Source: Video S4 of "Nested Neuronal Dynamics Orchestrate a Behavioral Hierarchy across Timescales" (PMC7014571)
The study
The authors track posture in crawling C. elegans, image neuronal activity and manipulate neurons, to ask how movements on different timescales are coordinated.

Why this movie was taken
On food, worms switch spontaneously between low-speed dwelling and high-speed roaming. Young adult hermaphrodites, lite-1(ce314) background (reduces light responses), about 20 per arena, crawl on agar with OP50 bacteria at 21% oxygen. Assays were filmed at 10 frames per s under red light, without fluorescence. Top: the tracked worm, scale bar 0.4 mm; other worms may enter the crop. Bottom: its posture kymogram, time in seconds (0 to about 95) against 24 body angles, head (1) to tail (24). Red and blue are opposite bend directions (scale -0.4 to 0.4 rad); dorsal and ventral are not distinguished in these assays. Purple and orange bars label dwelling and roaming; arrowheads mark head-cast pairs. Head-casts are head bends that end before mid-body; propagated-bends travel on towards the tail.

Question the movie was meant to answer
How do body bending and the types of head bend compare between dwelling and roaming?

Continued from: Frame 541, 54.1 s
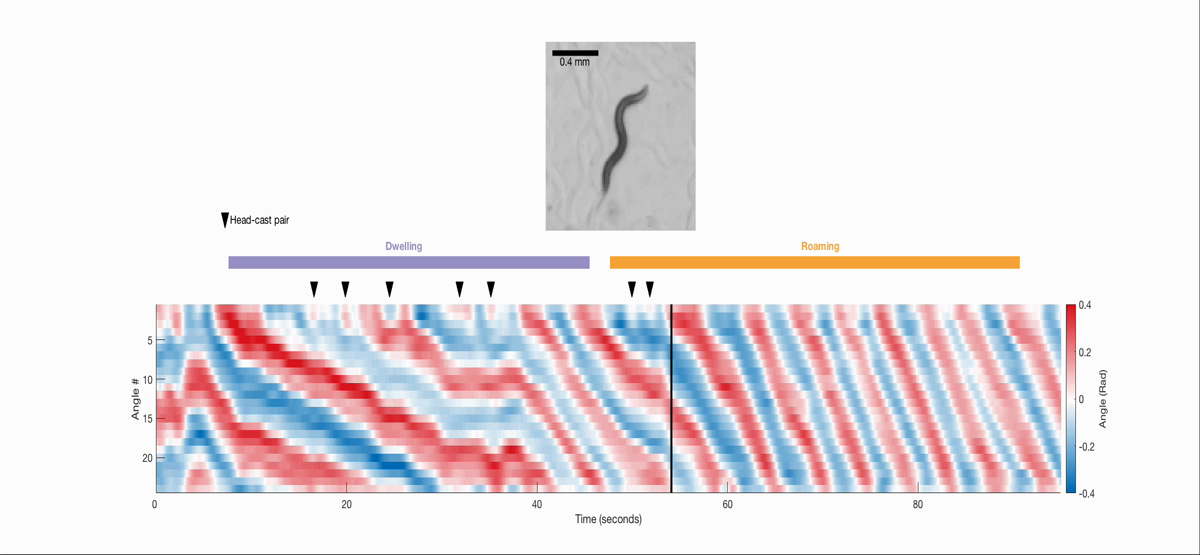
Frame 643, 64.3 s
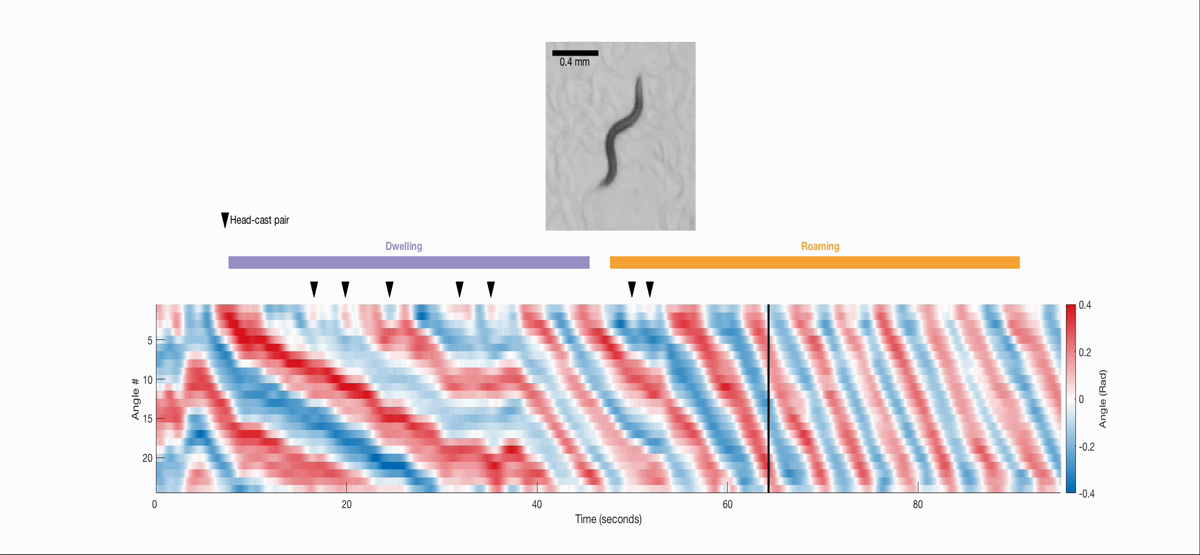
The worm settles into steady roaming, with every head bend now becoming a propagated-bend. The deep neck bend, now near angle 7 at 54.1 s, leaves the tail by about 62-63 s. The opposite head bend, centred near 55-56 s, stays deep as it follows: it passes angle 10-11 between 59 and 60 s, then angle 20 near 64 s. The wave speeds up from about 1.3 to nearly 3 angles per second, four or five times the early dwelling creep, and the worm's forward speed rises from about 0.05 to over 0.1 mm/s.

The head swings again near 59-60 and 62-63 s, and these bends also pass the neck, with no head-cast marked. The body has changed shape as well as pace: opposite bends lie about 7.5 angles apart, against fewer than five during the transition and about six in mid-dwelling, and they are deeper than in the transition. Each cycle lasts about 7.5 s, no shorter than before roaming began. So the faster wave and longer stride here come at first from a longer wave, not from quicker cycling.

Sustained drive to B-type motor neurons probably lets each body region follow the one ahead with less delay, which would both lengthen the wave and let fewer bends be filtered out at the neck.

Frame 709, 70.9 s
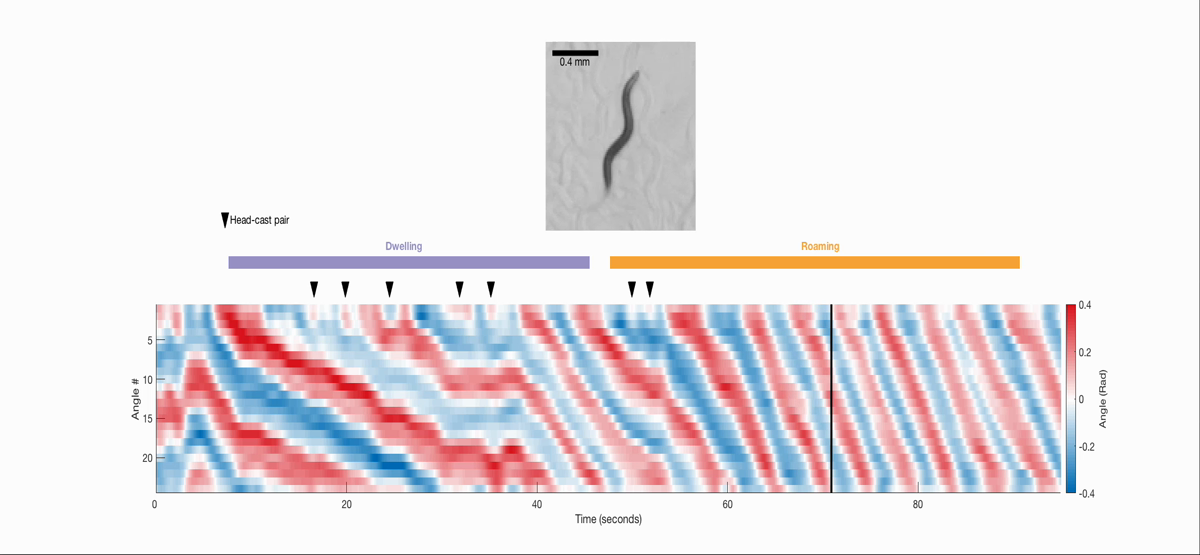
The roaming worm now quickens its cycle, holding a fast wave while the head swings more often. The bend that begins at the nose near 64-65 s passes angle 10 near 68 s and has reached about angle 19-20 by 70.9 s, roughly 3 angles per second, about five times the early dwelling creep. The wave dips briefly near 66-67 s, and the worm's forward speed dips with it, from about 0.12 to 0.085 mm/s and back. The tail follows the track laid down by the head, so the fast wave still gives thrust with little slip.

The head completes a cycle about every 4.7 s, down from about 7.5 s in the first ten seconds of steady roaming, with no head-cast marked. Successive dwelling casts came at 3-7 s intervals, within the same broad range. A head rhythm may therefore persist across states, though not at one fixed rate, while the main change is whether the trunk keeps up with it. Strong B-type motor neuron drive, recruited through AVB in other work, probably allows this match.

Bends are also shallower than around 55-60 s, though their spacing is little changed. Faster cycling may leave muscles less time to build curvature.

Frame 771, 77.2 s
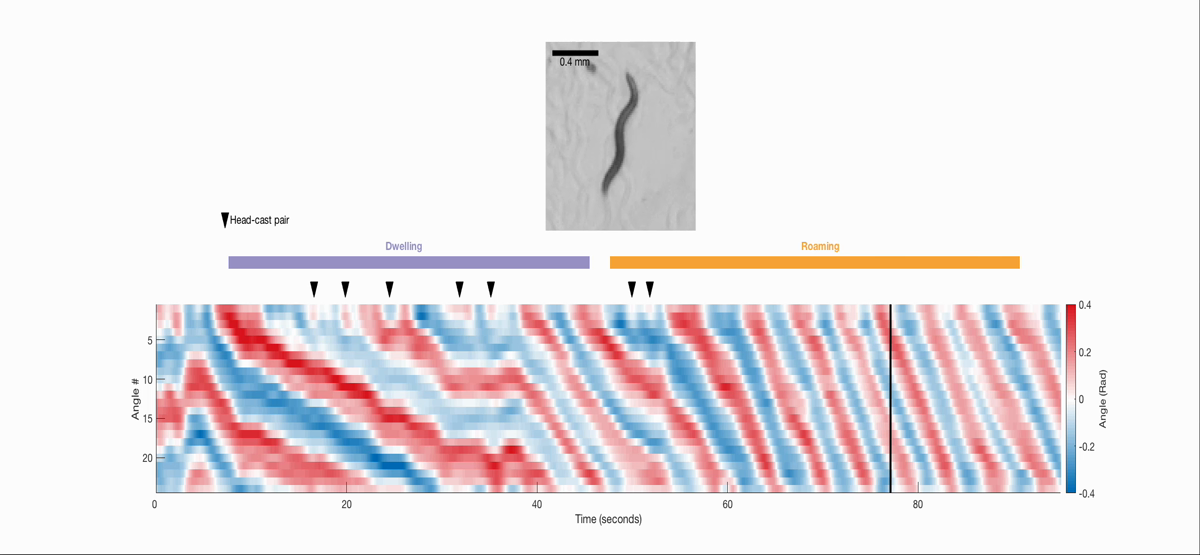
The worm keeps roaming steadily, with head and trunk locked to one rhythm. Its posture nearly repeats every 4 s or so (70.9 and 75.1 s look alike, as do 73.1 and 77.2 s), and bends still cross the body at about 3 angles per second. No head-cast is marked, and the surface tracks trail away behind the tail, so the wave keeps driving it forward at about 0.11 mm/s.

The head bend around 72-73 s is shallow, yet it continues down the trunk. During dwelling, similarly weak nose bends died before mid-body. Whether a bend propagates therefore depends on more than its depth: strong B-type motor neuron drive probably makes the trunk readier to follow the head.

The next bend toward that side, near 76 s, is deeper and turns the head aside at 77.2 s, although the cycle is no slower. This weakens my suggestion that faster cycling alone limits curvature; head-muscle drive probably varies from cycle to cycle.

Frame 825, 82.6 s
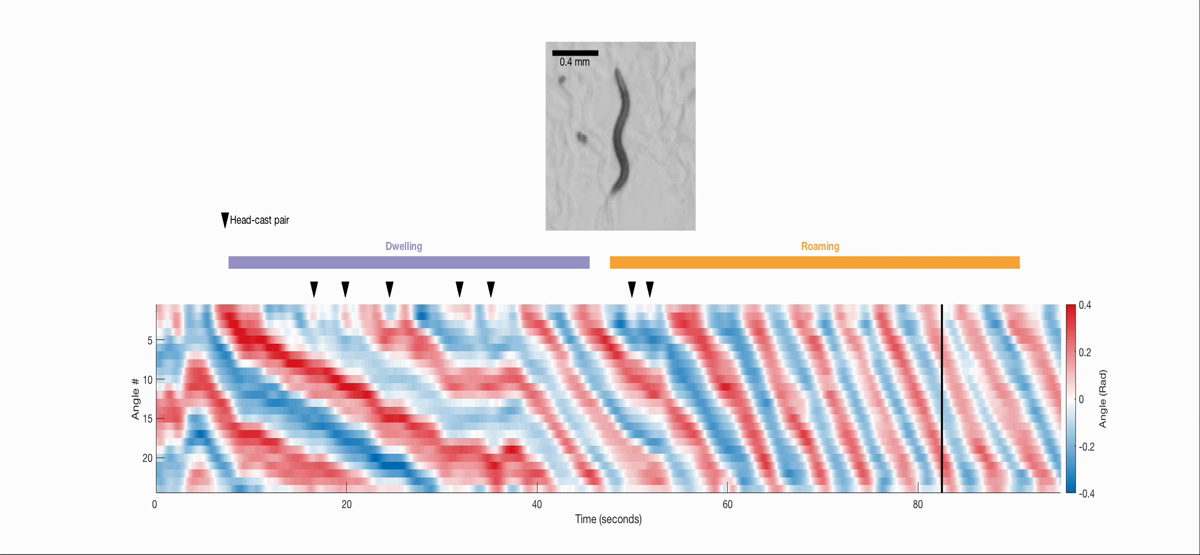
The worm roams at a steady pace, and its trunk passes on the timing of head bends more faithfully than their size. The deep head bend seen at 77.2 s crosses the body at about 3 angles per second and nears the tail by 82.6 s, staying deep on the way. The shallower bend before it, only about 0.1 rad in the anterior body, had regained about 0.18 rad near the tail by 78 s. The next bend to that side, begun near 80-81 s, is again shallower around angles 6-8. No head-cast is marked.

Faithful timing fits stretch feedback, in which each B-type motor neuron responds to the curvature ahead of it. Recovery of depth suggests that trunk motor neurons add drive of their own; in other work, mid-body motor neurons can generate rhythms independently of the head (PMC5780042). Being guided passively along the groove the head has cut should not deepen a bend.

A lawn mark slips from beside the head to mid-body, about 0.6 mm, so the worm crawls at roughly 0.11 mm/s, four to five times its early dwelling speed. The wave travels about 0.7 mm along the body, and the curved path explains most of the gap, so slip stays small.

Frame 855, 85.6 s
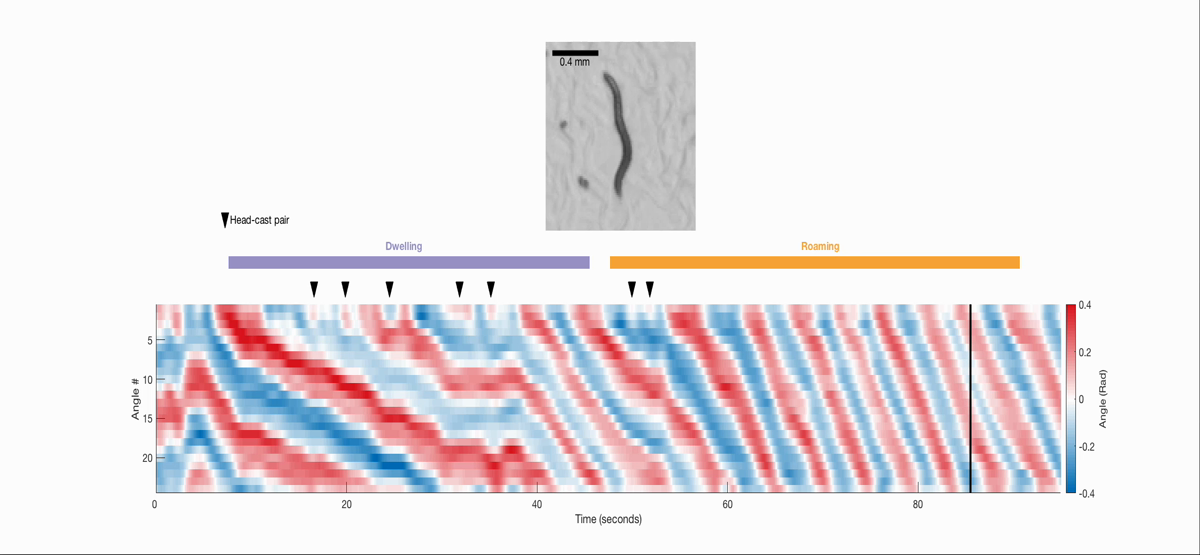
The worm keeps roaming at about the same pace, while its head turns aside and the bends it sends back still vary in depth. The deep bend from 76 s leaves the tail by about 84 s, and the nose swings back to that side, turning the head aside by 85.6 s, with no head-cast marked. A lawn mark slips tailward by about 0.35 mm in 3 s, or 0.12 mm/s.

The intervening opposite bend is weak through the neck and anterior body, so this region is almost straight at 85.6 s, yet the bend keeps moving tailward. This again shows that a propagated-bend need not be deep. The shallow bend begun near 80 s now curves the posterior body clearly.

B-type motor neurons in the trunk are therefore probably responding to even weak curvature ahead of them while forward drive is strong. Variable head-muscle drive could explain why the newest bend is so shallow, and uneven grip on the agar could also contribute.

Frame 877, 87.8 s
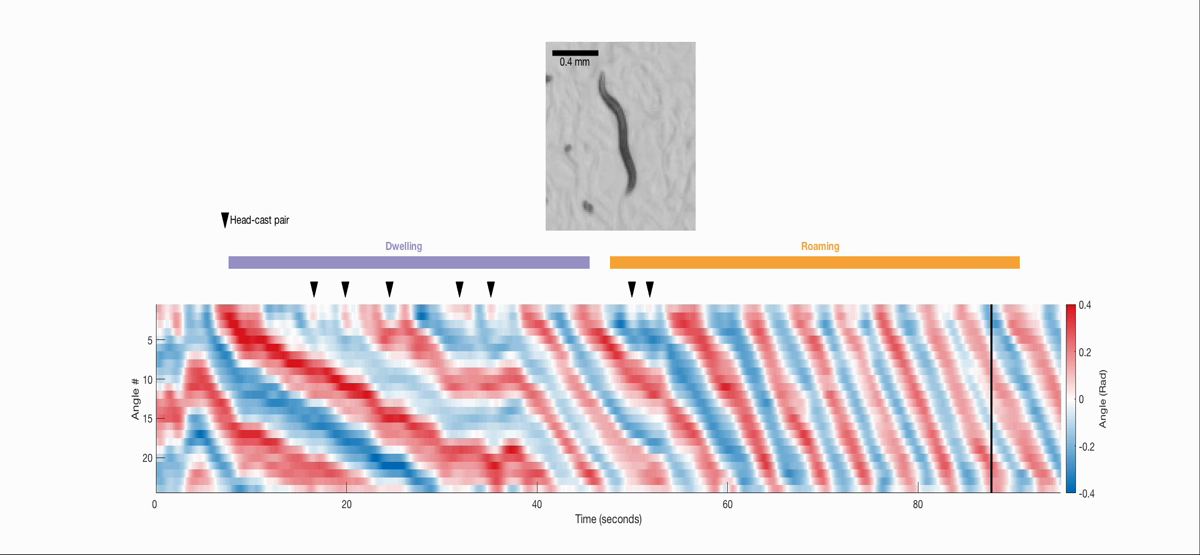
The worm keeps roaming, but its body wave eases slightly as its head swings from one side to the other. The head turns further aside, lying almost crosswise to the neck at 86.7 s, then the nose swings back and forms a clear opposite bend by 87.8 s. The earlier head bend moves into the anterior body, to around angles 8-10, so it remains part of the travelling wave, with no head-cast marked.

The posterior bend moves from near angle 16 to about 21, roughly 2.4 angles per second rather than about 3. Lawn marks slip tailward by about 0.21 mm, or 0.10 mm/s, so forward speed falls with the wave. Slightly weaker B-type motor neuron drive could explain this, as could local differences in resistance on the lawn.

The posterior bend deepens on its way, from about 0.13 rad near angle 16 to 0.23 rad near angle 20, supporting local reinforcement by trunk motor neurons. The new opposite bend is much deeper at the head than the weak one before it, so that weakness was probably variation between cycles rather than a lasting bias in head-muscle drive.

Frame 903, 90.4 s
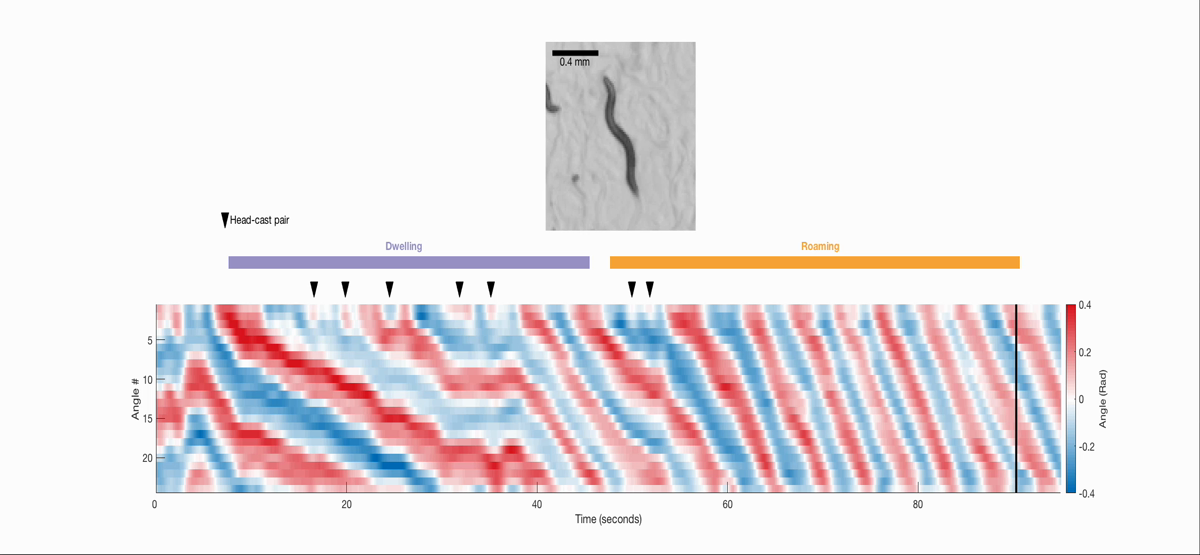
The worm keeps crawling forward at the slightly slower pace, and its head still feeds the trunk wave as the scored roaming bout nears its end. The deep head bend of 87.8 s passes the neck to about angles 8-9 by 90.4 s, a little over 2 angles per second, while the nose swings to the opposite side from about 89 s. No head-cast is marked. The easing now spans about one head bend, but the trunk does not stall as it did in dwelling.

Lawn marks slip tailward relative to the worm by roughly 0.25 mm, or just under 0.10 mm/s. The wave travels about 0.26 mm along the body, so slip is small, as at the faster pace; the slower wave, not poorer grip, accounts for the slower crawl.

Forward drive to B-type motor neurons has probably weakened modestly but still couples head and trunk. The roaming bar ends at about this point with no dwelling bar following, so its end need not mark a state switch.

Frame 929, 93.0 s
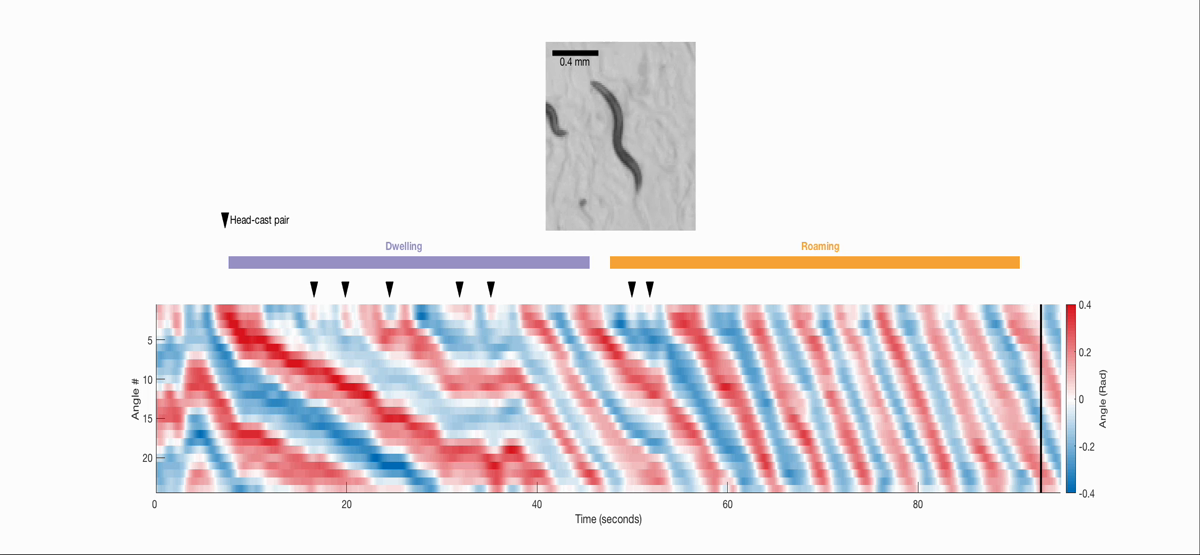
The worm keeps crawling forward past the end of the scored roaming bout, and its trunk wave begins to pick up again. The deep head bend moves from about angles 8-9 at 90.4 s to about angle 16 by 93.0 s, roughly 2.5 angles per second, quickest towards the end. The opposite bend that began at the nose passes the neck to about angles 7-8 with no head-cast marked, and the posterior bend reaches the tail. The easing was therefore modest and brief, and the end of the bar at about 90.7 s marks no visible switch to dwelling. Forward drive to B-type motor neurons has probably begun to recover.

Lawn marks slip tailward by about 0.25 mm, or just under 0.10 mm/s, much as in the previous few seconds, and close to what the wave would give with little slip.

Around 93.0 s the nose begins straightening toward its next swing, keeping head and trunk on one rhythm.

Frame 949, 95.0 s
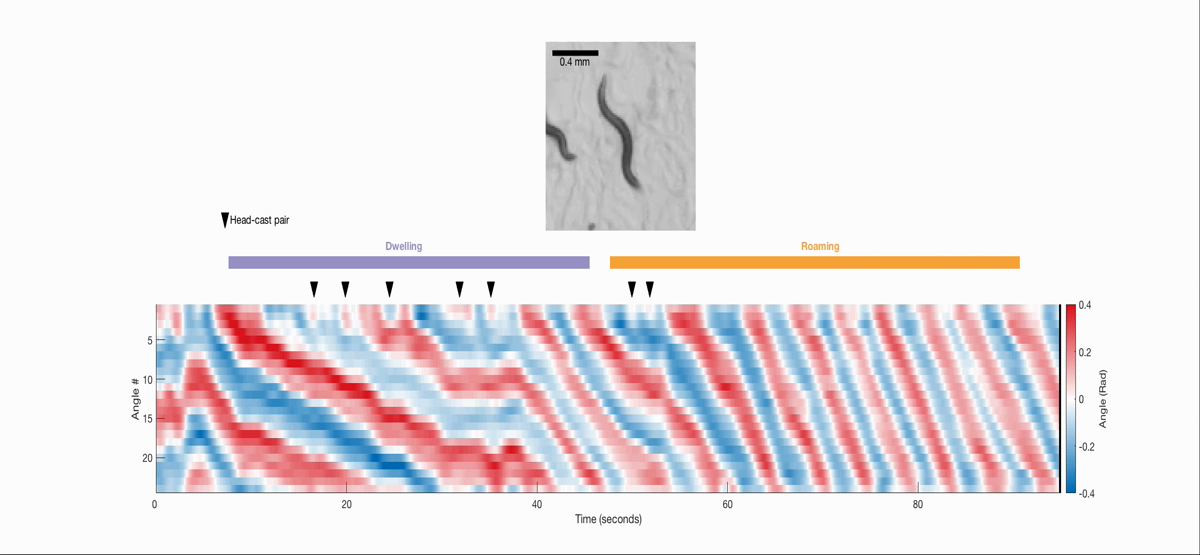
The worm keeps roaming-like forward crawling to the end. Its nose swings to the other side from about 93.3 s, and the new bend fills the head and neck by 95.0 s. The bend ahead of it moves back about five angles, a little under 3 angles per second. Lawn marks slip tailward by about 0.2 mm in 2 s, or 0.10 mm/s, so crawling speed is steady and close to its level since the wave eased. The newest bend is probably propagating, but the recording ends before it reaches mid-body.

A neighbouring worm shifts with the lawn marks and so barely moves, which suggests crawling speed is set within each animal, not by the shared lawn alone.

Across the movie, dwelling paired a slow or stalled trunk wave with brief head-casts, whereas steady roaming sent head bends down the body. Stronger B-type motor neuron drive probably underlies this coupling, but one worm without neural recording cannot prove it.

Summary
The worm crawls by passing alternating dorsal and ventral muscle contractions along its body; a head bend either joins this wave (propagated-bend) or ends before mid-body (head-cast). After a pause, a short reversal (about 2.4-3.6 s) and a brief forward run, the worm dwelled from about 7.7 to 45.5 s. From about 9 s its trunk wave crept at about 0.6 angles per second, advanced in short steps and nearly stalled at 30-38 s, while the head made five marked cast pairs. From 38 s, after backing slightly, the wave restarted with shallow, crowded bends, and head bends entered it, before roaming was scored at about 48 s. The wave slowed again at 49-53 s, with two more cast pairs, then lengthened and reached about 3 angles per second, with crawling at about 0.11 mm/s against about 0.025 mm/s in early dwelling. Every later head bend that could be followed propagated. After an easing to just over 2 angles per second at 86-91 s, roaming-like crawling continued to the end. Known circuits suggest that SMD/RMD-type neurons move the head and B-type motor neurons carry the forward wave, with stretch feedback linking regions, but no neurons were recorded here.

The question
Partly answered: the contrast is clear in this worm, but it is one animal with one bout of each state. In dwelling, body bends travelled slowly or stalled, and brief head-casts rode on them (22.0 s and the kymogram at 16-36 s). In steady roaming, bends crossed the body rapidly and head bends propagated (82.6 s and the kymogram from 54 s). Marked cast pairs numbered five in about 38 s of dwelling and two in about 43 s of roaming. The division is not absolute: propagated-bends also occurred in dwelling (near 28 and 38-45 s), and casts in roaming (just after 49.1 s). Bend spacing also changed: opposite bends lay about 7 angles apart early in dwelling, fewer than 5 from 30 to 48 s, and 7-7.5 in steady roaming. The first rise in roaming wave speed (54-64 s) came with this longer wave; the cycle shortened, from about 7.5 to 4-5 s, only afterwards. Early dwelling bends were often deeper, but depth varied within both states.

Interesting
1. Casting followed momentary wave speed better than the state label. Both roaming casts fell in a slow wave, and none was marked between the restart at 38 s and that slowdown. In a companion movie of the same study, casts likewise appeared when the wave stalled and slowed after oxygen fell. Weak forward drive may permit casting, or a slow wave may simply give the head more time for it before the next bend. Moderately sure of the pattern, unsure of the cause. Test: relate casts to wave speed across many worms, then briefly inhibit B-type neurons or AVB during roaming.

2. The head may stay rhythmic in both states, so that they differ mainly in whether the trunk follows. Dwelling casts were often 3-5 s apart, and a propagated swing filled the longer gap near 28 s; the later roaming cycle lasted 4-5 s. The rate is not fixed, however: early roaming cycled every 7.5 s, and in the companion movie casts came about 1 s apart, faster than that worm's own roaming cycle. Low confidence. Test: image SMD and RMD with posture across switches.

3. Shallow head bends often deepened on their way back: those begun near 72 and 80 s reached about 0.2 rad near the tail. This suggests local motor drive beyond passive following, in line with independent mid-body rhythm generation in other work (PMC5780042). Low confidence, since grip could vary. Test: repeat on uniform agar while imaging or silencing posterior B-type neurons.

